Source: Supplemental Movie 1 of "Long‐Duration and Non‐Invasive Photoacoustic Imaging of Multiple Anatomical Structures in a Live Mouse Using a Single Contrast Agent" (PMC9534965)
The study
The authors inject a near-infrared dye-labelled antibody into living, anaesthetised athymic nude mice and test it as a contrast agent for photoacoustic imaging. The antibody is a human IgG4 isotype control (about 147 kDa, sulfo-cy7.5 dye) with no specific binding target.

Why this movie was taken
It belongs to the time-course imaging of the ear by optical-resolution photoacoustic microscopy. Blood is detected without label at 559 nm and the antibody at 780 nm; the movie has no colour key, but by the paper's figures red should be blood and green the antibody. The protocol is a scan before injection, about 0.2 µL of antibody (20 mg/mL) into the ear, then scans at 3, 15, 30, 60 and 180 min under anaesthesia, each taking 220 s. Printed labels run from "Pre-injection" to "3 hours". Single panel, scale bar 100 µm. Frames sharing one label may be steps through depth rather than time; this is not stated.

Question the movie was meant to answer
Where is the antibody signal in the ear relative to the blood vessels, and does its distribution change between scans?

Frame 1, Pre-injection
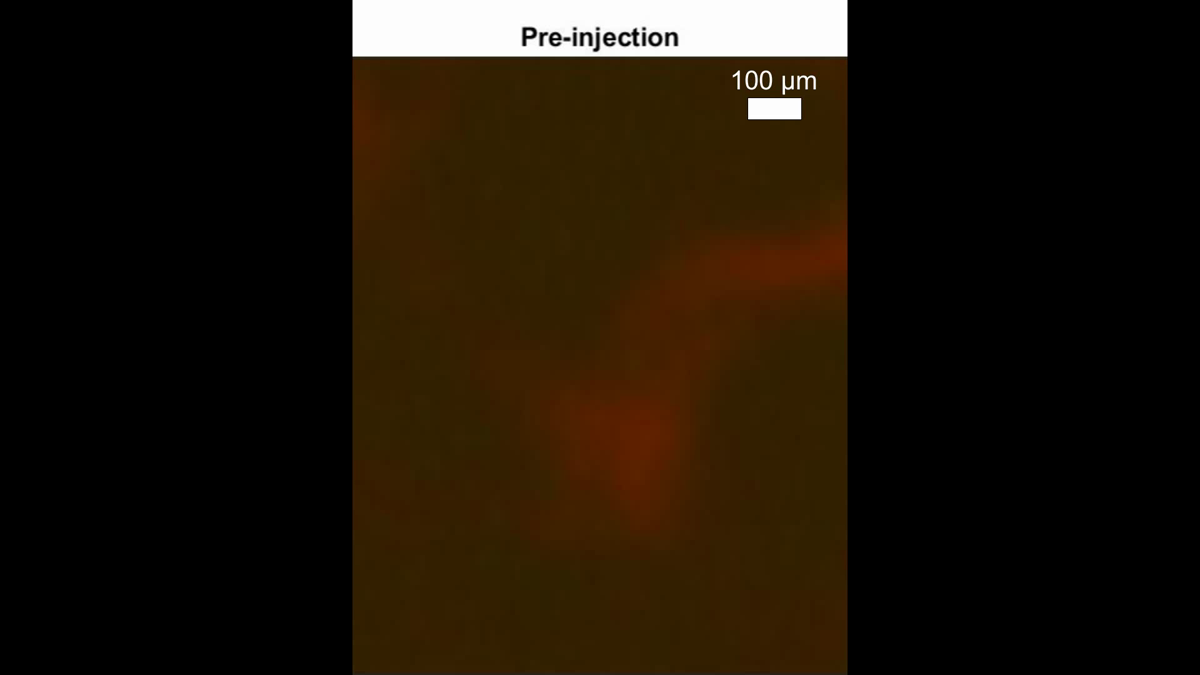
The mouse ear is two thin sheets of skin around a cartilage plate, fed by arterioles, capillaries and venules running through loose, collagen-rich dermis, with lymphatics draining the tissue fluid. Haemoglobin packed in red cells absorbs strongly at 559 nm, so the blood reports itself without a label. The experiment will place a dye-labelled IgG4 with no target in this tissue. At about 147 kDa, an IgG crosses continuous capillary endothelium slowly. From work in other skin, antibody left in the dermis spreads through the matrix by the injection's own pressure and then by slow diffusion, and leaves mainly by lymphatics; antibody delivered into a vessel would instead be swept away within seconds to minutes.

Before injection, this piece of ear is perfused and antibody-free. Blood fills a curved vessel that leads to a broader patch, perhaps a branch point or a bend into depth, with a fainter hint of blood at the opposite edge. The study's companion movie shows the same picture with a 25 µm scale bar, so the printed 100 µm bar almost certainly does not apply here: the vessel is only about 20 to 25 µm wide, a small arteriole or venule, in a view of roughly 160 by 200 µm. Its soft borders fit such high magnification. The surrounding tissue shows only a weak, structureless background, a baseline for this small patch alone.

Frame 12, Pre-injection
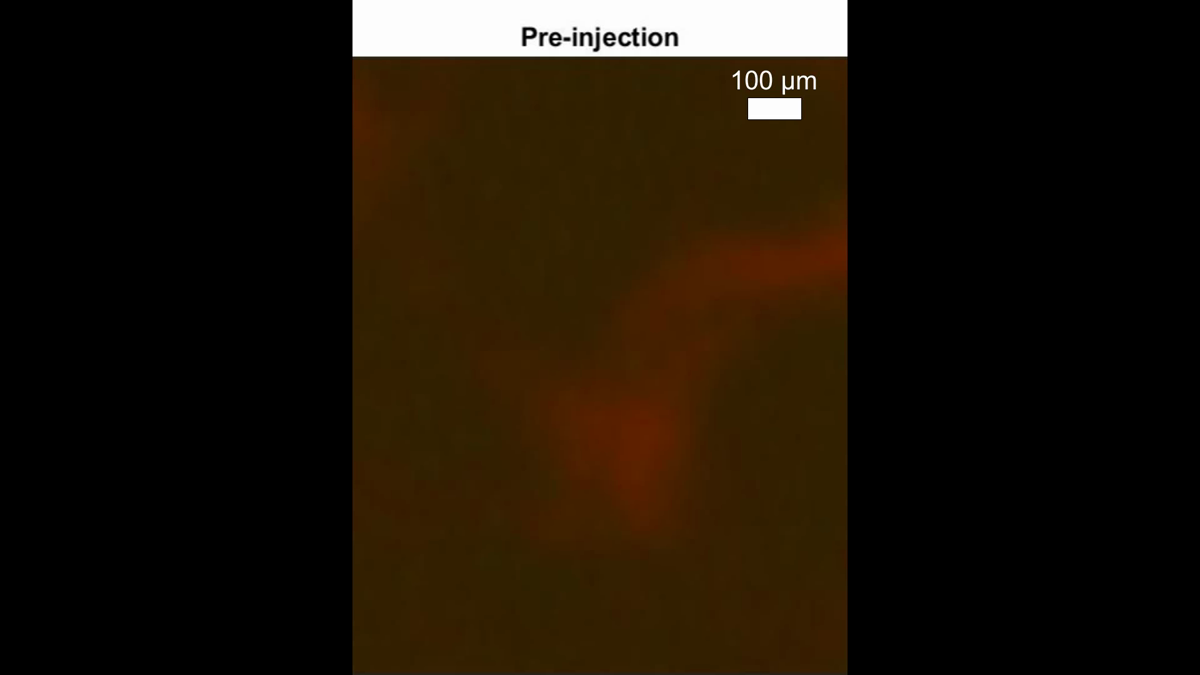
The ear did not visibly change. The blood-filled vessel keeps its course, width and haemoglobin signal, the broader patch it leads to keeps its outline, and no antibody signal has appeared in the surrounding dermis, as expected before injection.

This stillness says little about the vessel's physiology. One scan takes 220 s, so these frames are probably the same scan held on display, and they cannot show red cells flowing or the arteriolar wall constricting and relaxing. If they were steps through depth, vessels at other levels should come into and out of view, and none has so far. The useful result is a narrow one: this small patch holds no structured 780 nm signal before injection. It cannot show that the rest of the ear is equally blank, so follicles or other skin structures that absorb at 780 nm could lie outside it.

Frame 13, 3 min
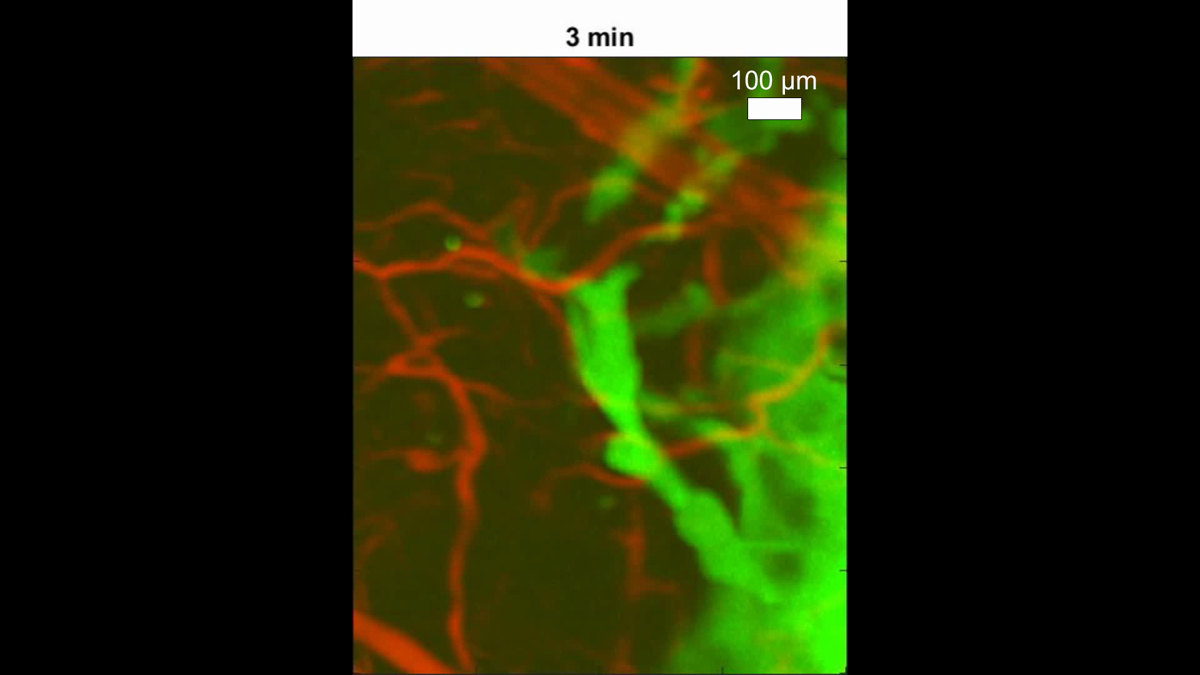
The ear's lymphatics have probably taken up the antibody already. A broad antibody depot fills the dermis on one side, and from it runs a sharply bounded channel, swelling to roughly 110 µm and narrowing to about half that. It crosses red-cell-filled vessels but carries little blood signal itself. This irregular, branching, blunt-ended form fits lymphatics better than blood vessels, and the narrowings may be valves. Free diffusion would carry IgG only about 100 µm in this time and leave blurred edges. More likely, injection pressure swelled the matrix, pulled open the loose junctions of initial lymphatics and drove fluid in. Mixed signal where the two vessel types cross probably reflects overlap in depth, not antibody in blood.

The many arterioles, venules and finer vessels now in view were not formed in minutes. The pre-injection picture is a roughly sixfold enlargement of one small patch beside the channel's rounded bulge, where the same 20 to 25 µm vessel curves to the same rounded end. The before-and-after comparison therefore holds only for that patch, which has no antibody yet; no antibody-free baseline exists for the depot or the channel.

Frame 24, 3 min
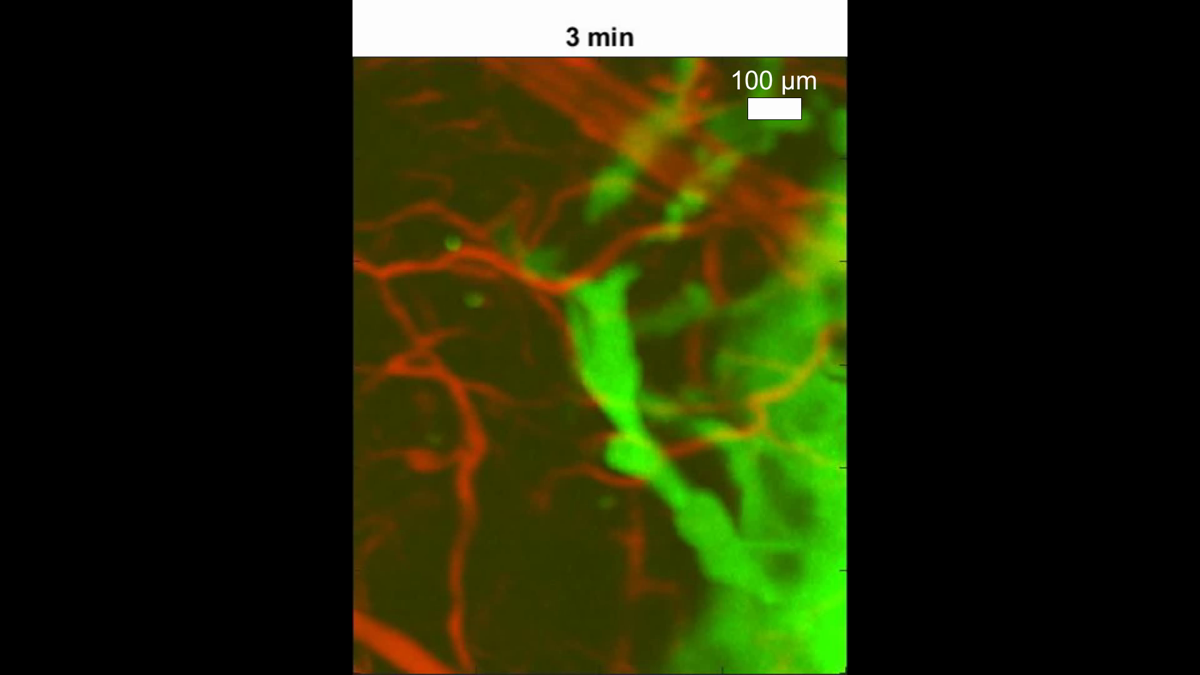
The antibody did not visibly move over this interval: the depot, the lymphatic-like channel with its swellings and narrowings, and every blood vessel keep their outlines. These frames are almost certainly one 220 s scan held on display, since steps through depth would bring different vessels into focus. They therefore cannot show whether the lymphatic wall is contracting, whether the presumed valves work, or which way fluid is flowing.

The held view does show where the antibody is not. Most blood vessels beyond the channel, away from the depot, carry haemoglobin signal with no detectable antibody; the largest of them shows a trace at 780 nm, only a few per cent of the channel's signal, which haemoglobin itself could give. So little has reached the local blood at this sensitivity. That fits an IgG too large to enter capillaries readily, with any antibody returning through lymph greatly diluted in the circulation. A few small, round, weak spots lie in that same territory, detached from the channel; they could be hair follicles or other skin structures that absorb at 780 nm, and need not contain antibody.

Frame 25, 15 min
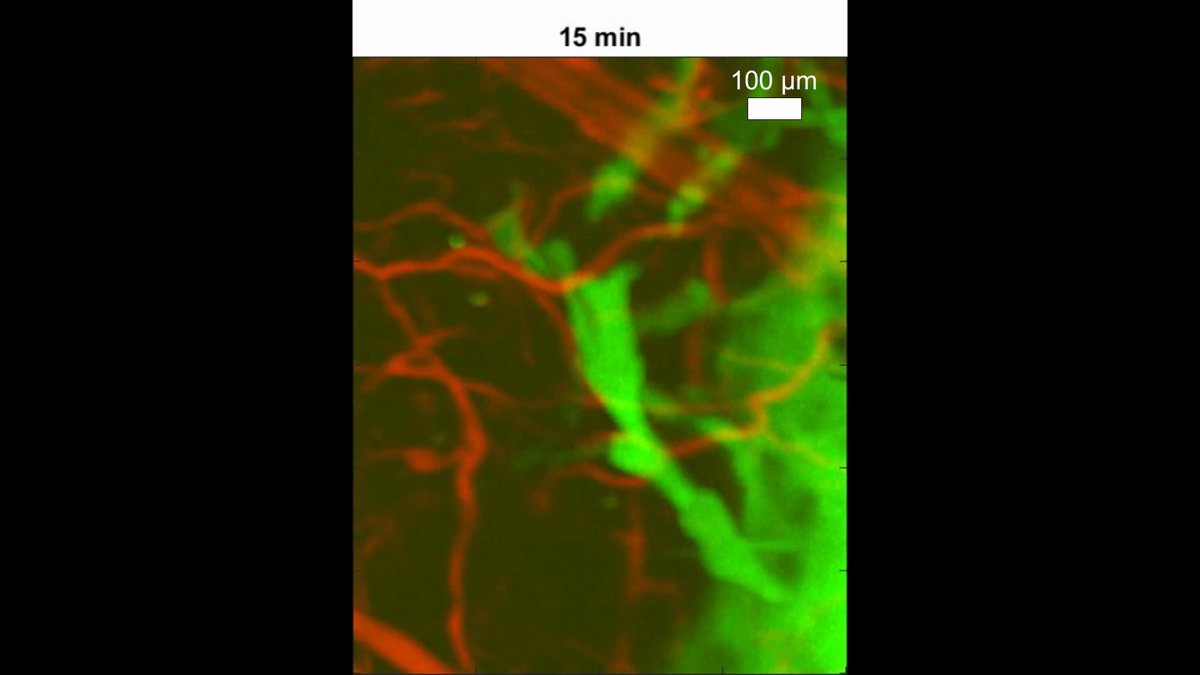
Antibody is probably moving farther through the ear's lymphatic network, filling segments that held little at 3 min. The channel now continues more strongly past the blood vessel crossing its far end, into a forked segment nearly 200 µm long that was only faint before. A thin, weak side branch has also appeared from the rounded bulge midway along the channel, so that bulge is more likely a branch point than the blind end my earlier "blunt-ended" implied.

Over these 12 minutes, diffusion through open dermis should have blurred the channel's borders, yet they stay sharp, which supports antibody confined within a lumen. Residual injection pressure, lymphatic pumping or diffusion along the lumen could each have carried it; two scans cannot separate them. The depot remains large and can still supply antibody. The small round spots persist but have moved about 8 µm with the antibody image, as fixed skin structures would. The blood vessels have not moved even a micrometre, so the blood picture is almost certainly one scan reused as a map. It shows where vessels lie, but cannot tell whether they dilated, constricted or changed flow; those away from the depot show no clear antibody.

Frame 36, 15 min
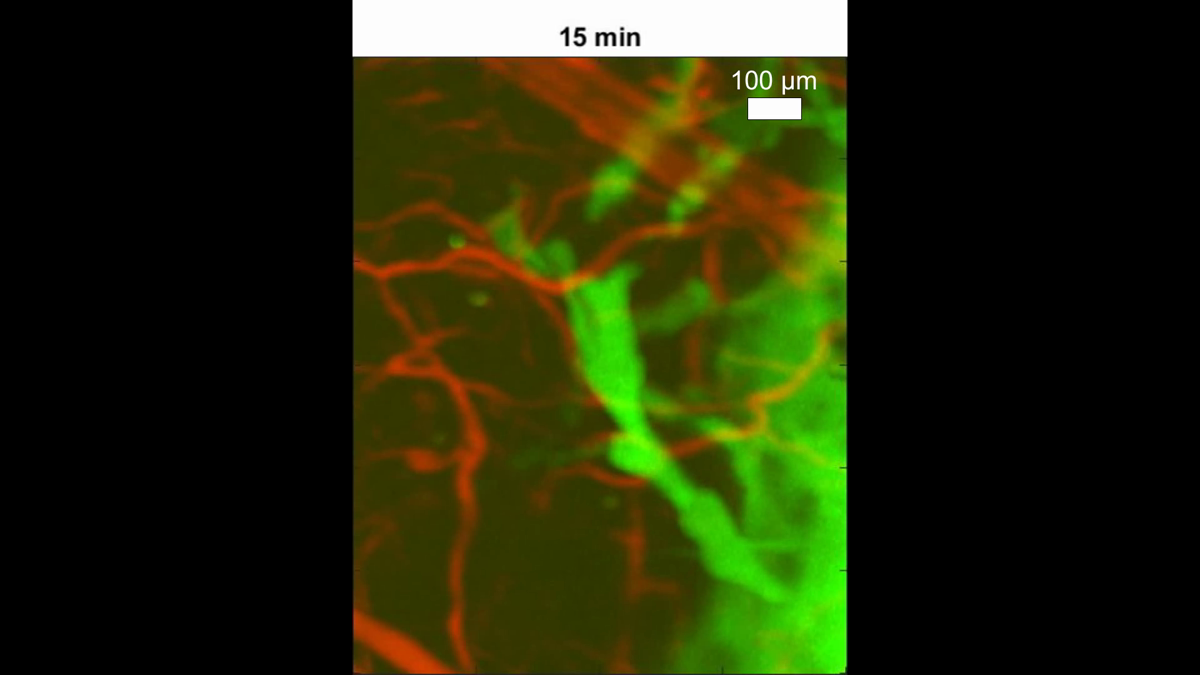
The antibody did not visibly move: the depot, the main lymphatic-like channel, its fork and its faint side branch all keep their outlines, and the blood vessels keep their calibre. This is again most likely one scan held on display, so it cannot show lymphatic pumping, valve action or flow direction.

The held view does show that antibody probably occupies several lymphatics, not just one. Two shorter antibody-filled segments run across the broad bundle of larger blood vessels, one of them beaded, and stop abruptly just beyond it. Those ends could be the blind tips of initial lymphatics, points where fluid stops at a closed valve, or places where the vessel dips out of focus; a later scan showing antibody beyond them would argue against blind tips. The mixed signal where they cross the bundle continues along the segments' own line and does not spread along the blood vessels, which favours overlap in depth over antibody entering the blood.

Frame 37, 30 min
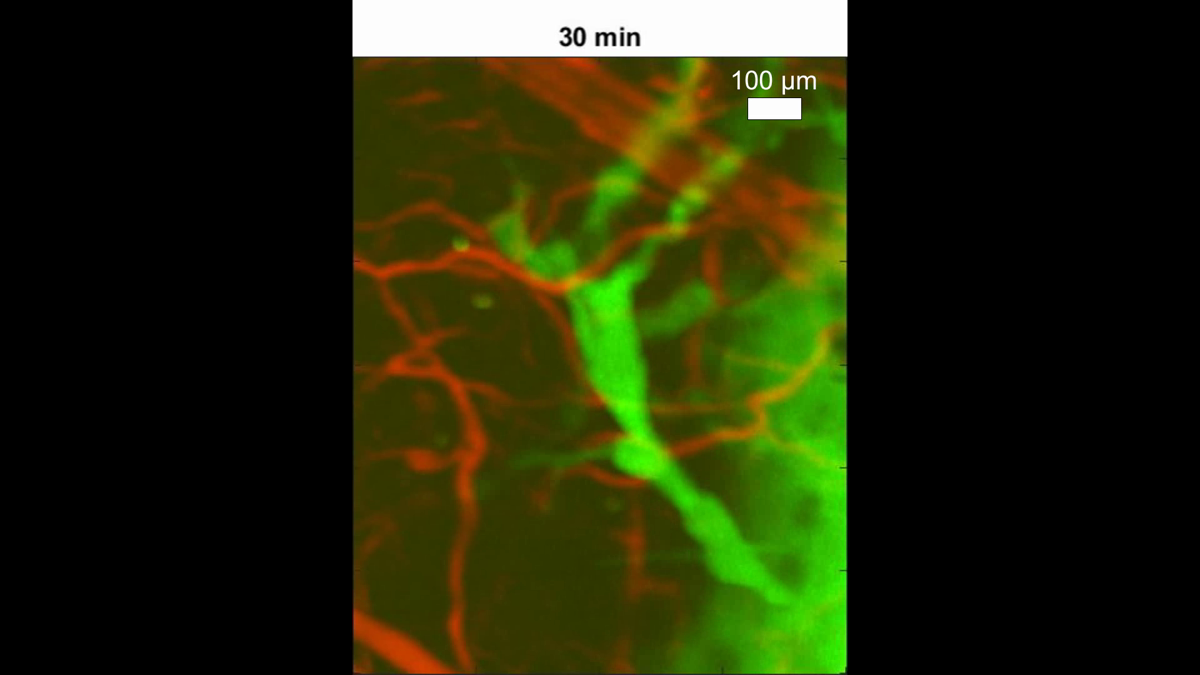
Antibody is redistributing through connected lymphatics, filling some segments while another empties. The beaded segment that stopped just past the large blood vessels now joins the main channel's forked end, and its neighbour reaches farther toward the channel. Their earlier ends were therefore not blind tips; closed valves, collapsed stretches or too little antibody to detect remain possible. The midway side branch is stronger, with a barely detectable offshoot and a faint detached patch beyond its tip. A thin, straight line crossing the channel's lower part now runs faintly about 160 µm past it, away from the depot.

In contrast, the antibody-filled strand linking the channel to the depot has almost vanished, while the neighbouring channel and a short curved segment stay sharp and bright in the same antibody scan, which argues against lost focus. Diffusion would hardly empty a strand beside a still-full depot. Probably antibody-free lymph flushed it, or it collapsed as injection pressure fell. The depot has also thinned in places, consistent with drainage or spreading. The main channel stays full, so supply and outflow may roughly balance, or its contents may be nearly stagnant. Flow direction remains unresolved, and distant blood vessels still show no clear antibody.

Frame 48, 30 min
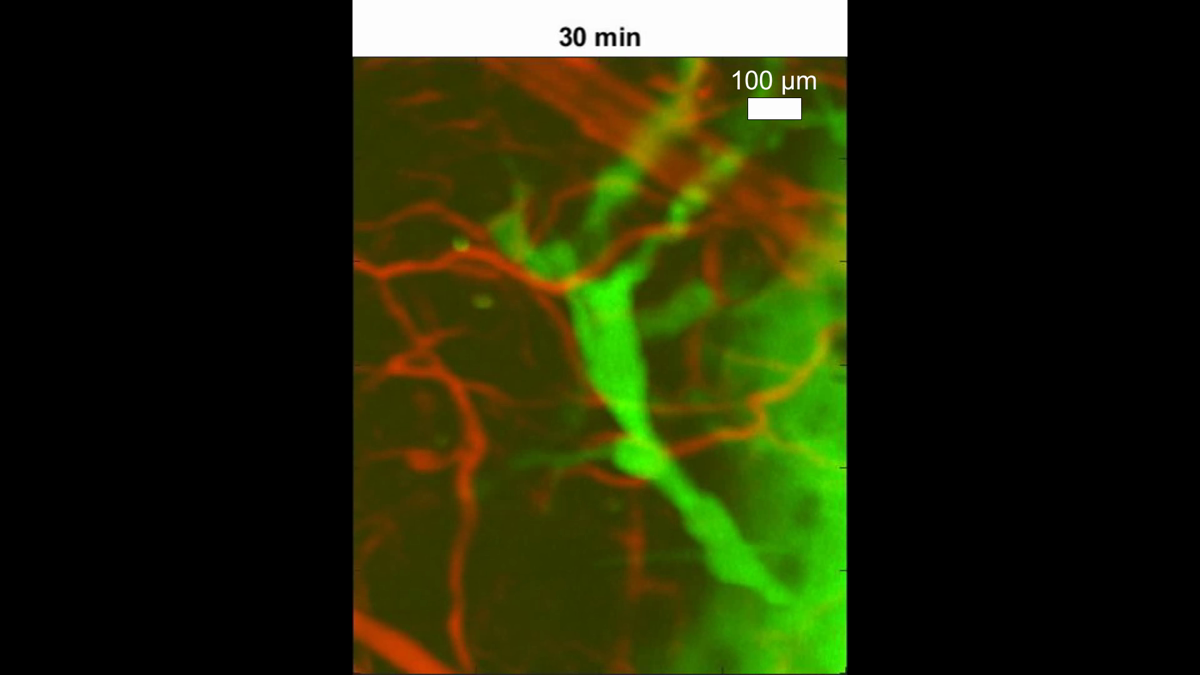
The antibody did not visibly move. The depot, main lymphatic-like channel, connected segments and side branch keep their outlines, as do the blood vessels, so this is again most likely one scan held on display. It cannot show pumping, valve action or flow.

The held view does offer a test of whether antibody enters blood inside the depot. A branching blood vessel there gives mixed signal where it lies among the antibody, but the antibody signal does not rise along the vessel's course; it is the same on the vessel as beside it, and the vessel reverts to mainly haemoglobin signal as it leaves toward the channel. That favours antibody around, above or below the vessel over a concentrated load in its lumen. The test is incomplete: blood may flow toward the depot in this vessel, or sweep antibody away too diluted to detect, and the blood map need not come from this same scan.

The main channel's tapered lower end still meets the depot's edge, so the lost strand need not have cut off its supply, although contact in this view could be overlap in depth.

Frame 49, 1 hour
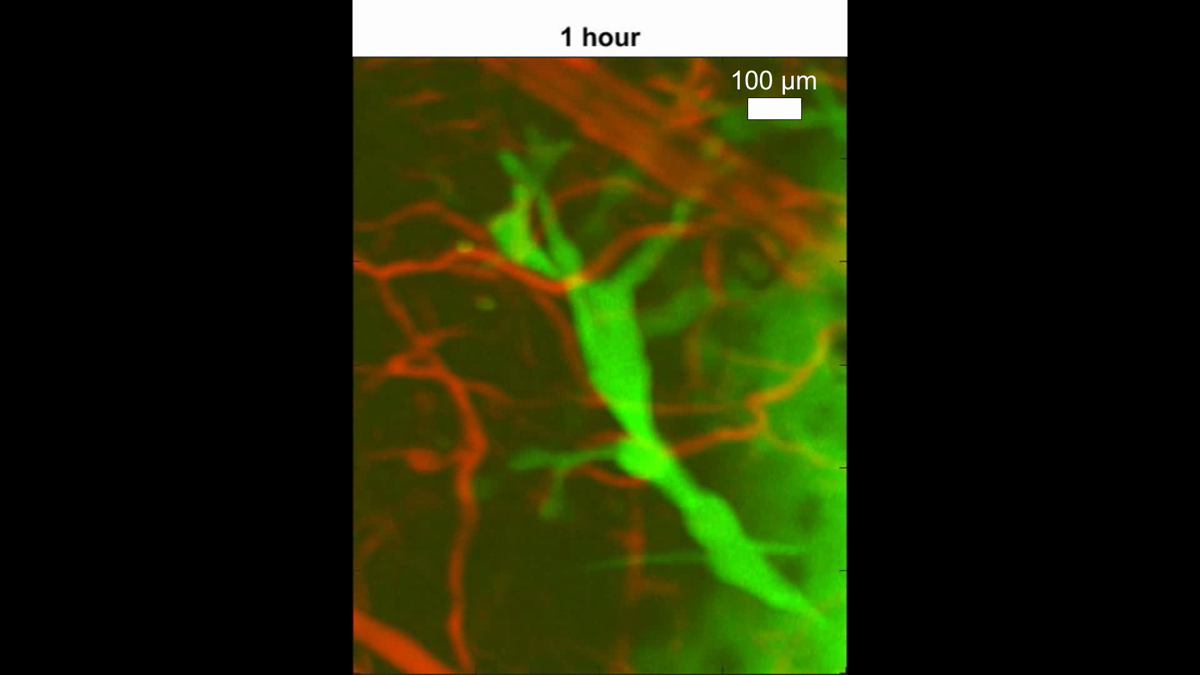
Antibody keeps redistributing through the lymphatics, and the balance has shifted. The two segments crossing the large blood vessels have lost roughly half to two-thirds of their signal, while branches on the opposite side have gained it. Beyond the fork, a broad rounded segment has been replaced by slender arms ending in faint new twigs, and the midway side branch is stronger, with its offshoot now clear. Diffusion alone would not empty some lumens while filling their neighbours, so local pressure, wall contraction or valve state probably redirects lymph. Antibody may also be backfilling blind initial lymphatics, so flow direction stays unresolved.

As antibody left the crossings, the mixed signal there largely faded along the segments' own line, which still favours overlap in depth over antibody in blood. The unchanged blood map adds nothing to this, since it appears to be one reused scan.

The depot has thinned further, while the dermis between it and the channel has gained a weak, diffuse signal, probably antibody spreading through matrix. The main channel's tapered end is now traceable roughly 65 to 80 µm farther into the depot. That may be channel already present but masked by surrounding antibody. The channel's strong signal an hour after injection implies continued supply or slow clearance.

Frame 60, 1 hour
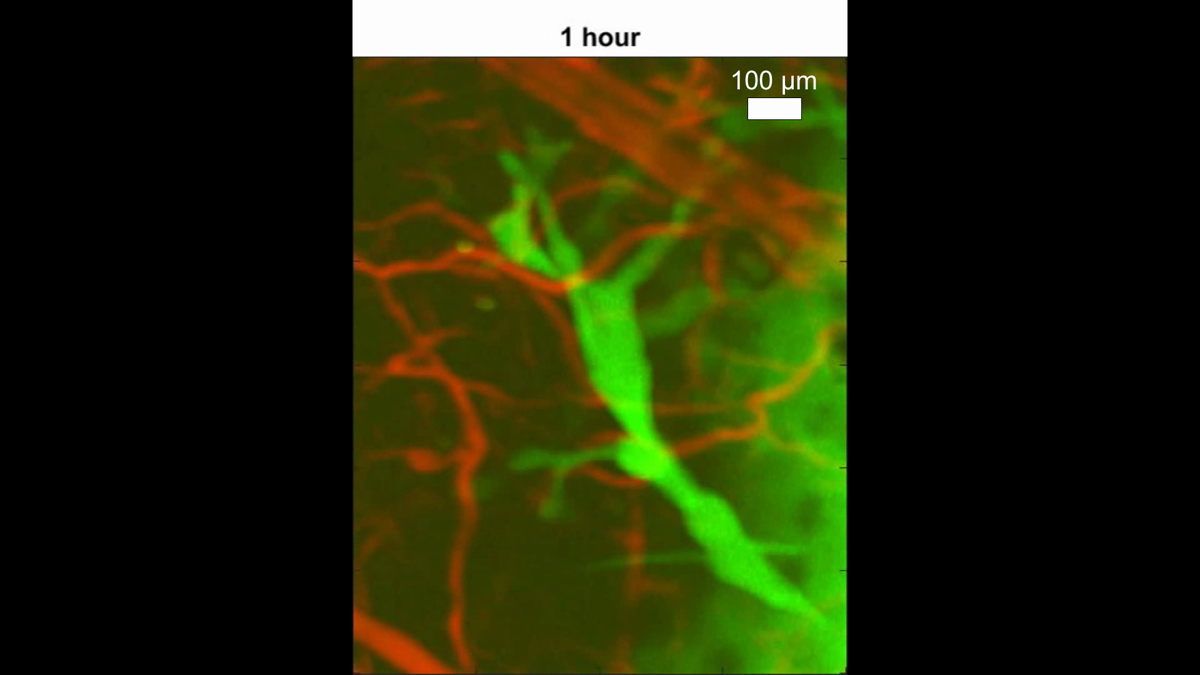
The antibody did not visibly move: the channel, its branches, the depot and the blood vessels all hold their outlines, so this is again most likely one scan held on display. It cannot show pumping, valve action or flow.

The held view does show that the lymphatic wall is retaining antibody well. On the side away from the depot, the dermis stays near background right up to the main channel's edge, with no halo around it; its slight rise is even across the field, as a scan-wide offset would be. An hour is enough for free IgG to diffuse a few hundred micrometres, so leakage must be small, or leaked antibody is diluted below detection. In other tissues, collecting lymphatics have continuous, zipper-like junctions that leak less than the button-like junctions and loose flaps of initial lymphatics [PMC7274196]. The channel's swellings and narrowings would suit a collector or pre-collector, but junctions are not visible here.

The thin, straight line across the channel's lower part is more likely a fine lymphatic filling than a hair. Beyond the channel it was missing at 3 min, faint at 30 min, and is now two to three times stronger and about 190 µm long. A hair moving into focus is not excluded.

